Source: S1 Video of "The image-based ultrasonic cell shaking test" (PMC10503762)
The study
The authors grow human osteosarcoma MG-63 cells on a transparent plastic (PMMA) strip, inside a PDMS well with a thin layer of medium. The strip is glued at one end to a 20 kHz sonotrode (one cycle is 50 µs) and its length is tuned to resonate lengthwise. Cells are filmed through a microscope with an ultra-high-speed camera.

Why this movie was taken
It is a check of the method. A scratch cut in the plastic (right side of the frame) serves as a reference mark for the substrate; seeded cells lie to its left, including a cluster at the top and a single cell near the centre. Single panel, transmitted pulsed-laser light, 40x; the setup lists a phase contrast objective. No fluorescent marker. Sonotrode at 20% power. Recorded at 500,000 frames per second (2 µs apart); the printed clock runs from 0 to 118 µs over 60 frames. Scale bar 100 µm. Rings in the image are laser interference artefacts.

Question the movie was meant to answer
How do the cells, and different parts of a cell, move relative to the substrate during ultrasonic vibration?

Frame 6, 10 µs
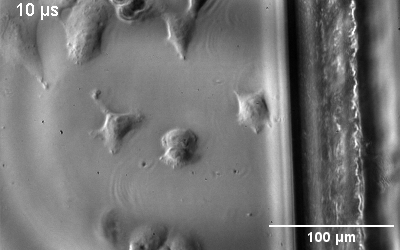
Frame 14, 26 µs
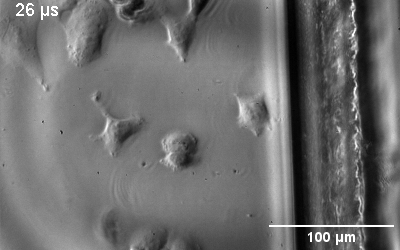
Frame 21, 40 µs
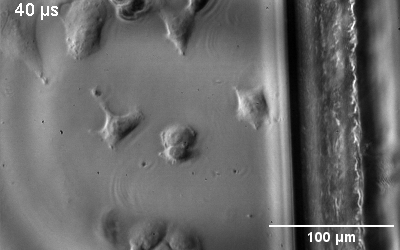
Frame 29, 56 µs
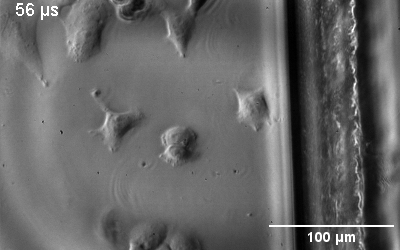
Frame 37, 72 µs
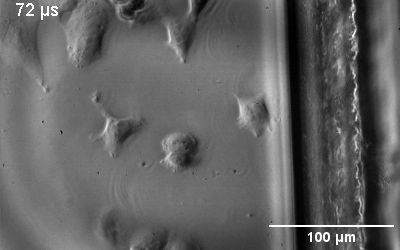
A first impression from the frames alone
Surface ridges appear on one stroke direction and smooth to a dome on the other. Seen: the upper lobe carries stacked ridges during strokes toward the lower group (about 10-16, 56-64 and 104-110 µs), turns mottled near the end of those strokes, and is a smooth dome on the opposite strokes (about 36-46 and 86-96 µs). The lobe's turning delay is similar at both ends (about 3.5 µs), yet its relief is not mirror-symmetric. Inference: the cortex or membrane may buckle when the lobe is sheared one way and be stretched smooth the other way, because its lower side abuts the second lobe. Buckling and recovery in microseconds would be an unusual readout of membrane reserve. One-sided contrast of the optics could also cause it.

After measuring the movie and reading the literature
Lagging cell lobe sharpens its edges alternately
In one small cell shaken 20,000 times a second, the upper lobe lags the plastic and its existing contours sharpen and fade once per cycle, first at one edge and then at the other; no new set of surface ridges was found, and the cause of the change is untested.

What cannot be settled comes first. Telling membrane folds from shading needs a membrane dye, quantitative phase, or the strip or illumination turned round; none exists here. The test I could run, whether the edge a body leans towards becomes sharp, held in 3 of 5 bodies leaning by more than one pixel and was reversed in 2 of 5, the lower lobe and the spindle cell. Two of the five share an edge. So a simple leaning rule does not hold generally.

In the one lobe reported, the change itself is real. Relief on its upper half varies about 1.7-fold each 50 us cycle and repeats closely through 2.4 cycles. It is strongest at about 8-16 us and weakest at 30-34 us, slightly before the reader's smooth window.

It is not the appearance of a ridge set. The same main contours stay near the same places and change strength; the top rim is sharp when the seam edge is soft, and the reverse half a cycle later. Contour number per column is 1.6-2.4 with highs on both strokes. The swing is unequal, however: 31% at the rim and 8% at the seam.

The lobe follows the plastic about 2.7 us late and shifts about 0.9 um either way against it. It is furthest up at 9.7 us, when its rim is sharpest (9.5 us). It also shortens and lengthens by about 4-6%, and is shortest at 13-17 us. That shortening was firmer than I first reported and favours compression, with or without creasing.

Whole-field focus or exposure is not a good cause, since the scratch changes 1% and a neighbouring cell 2%. A tall lobe could still be more sensitive, and the authors accept possible vertical motion.

The mottling is partly technical. A blemish sits at the same sensor pixels in S4, S6 and this movie, and the lobe centre crosses it at the lower turn. It explains the row of dots but at most about 7% of the fine contrast. Some inner bodies seem to move less than the rim, though one lies on the blemish.

In S7 the two-humped cell changes by 4% and 1% only, so ridge-then-smooth behaviour repeats in 0 of 1 comparable cells.

The paper plots the lag of another cell in this movie and proposes inertia as one reason; this cell is pictured but not discussed. I keep a narrow claim: in 1 lobe, existing contours change contrast in step with lagging, deforming motion. Its optical or mechanical cause is inferred.

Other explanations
1. Compression creasing the cortex or membrane, about 12%. For: 4-6% shortening, shortest at 13-17 us, close to the sharp phase; rim change exceeds seam change. Against: 0 one-sided rise in arc number, fixed peak positions, relief peaks about 3-5 us before the shortest length. Compression alone may also sharpen old contours.
2. Internal bodies sliding under the surface as main cause, about 15%. For: an inner bright wedge and a dark spot move 1.8 px in the camera frame against 4.5 px for the rim. Against: the dark spot lies on the blemish and had poor closure (1.5 px); identity of both unknown.
3. Whole-field focus or exposure change, about 8%. Against: scratch relief changes 1%, cell at (255,130) 2%; blur is equal on both strokes (inference). For: authors and a reviewer accept that vertical motion could alter focus or apparent deformation, and a tall lobe could be more focus-sensitive than a scratch. One-directional optics fixed to the camera is weakened, not excluded, by opposite signs in different bodies (3 and 2 of 5).

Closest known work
PMC10503762 (source; opened): nearest. Same movie, reports cell-body phase lag and visible internal movement. Left as new: only the measured contour modulation, near-antiphase edges and 4-6% shortening of one lobe.
PMC10565720 (opened, passages): same kind of camera and MG-63 cells, strain from oscillating microbubbles at 5 million frames/s; different drive; no wrinkl/buckl passage returned.
PMC3948700 (opened, passages): modelled nuclear motion relative to the cell base at 30-100 Hz; same inertial idea, much slower.
PMC5575107 (opened, passages): wrinkled neutrophil surface as membrane reservoir, unwrinkling over 50-200 s, sub-light-microscopic; not shown here.

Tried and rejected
High-pass contrast peaked at 40 us and did not isolate ridges. S4 as blemish mask, because it has its own speck; S6 used. Foot-tip tracking was unreliable, so the scratch is the reference. The first, noisy length trace was replaced by stepwise tracking, which made the shortening firmer. The general rule "the edge leaned towards sharpens" is rejected as general: 3 of 5 for, 2 of 5 reversed. My earlier statement that the spindle's polarity was unresolved is withdrawn: it is reversed. Searches for microsecond cell wrinkling found nothing close; a limited search.

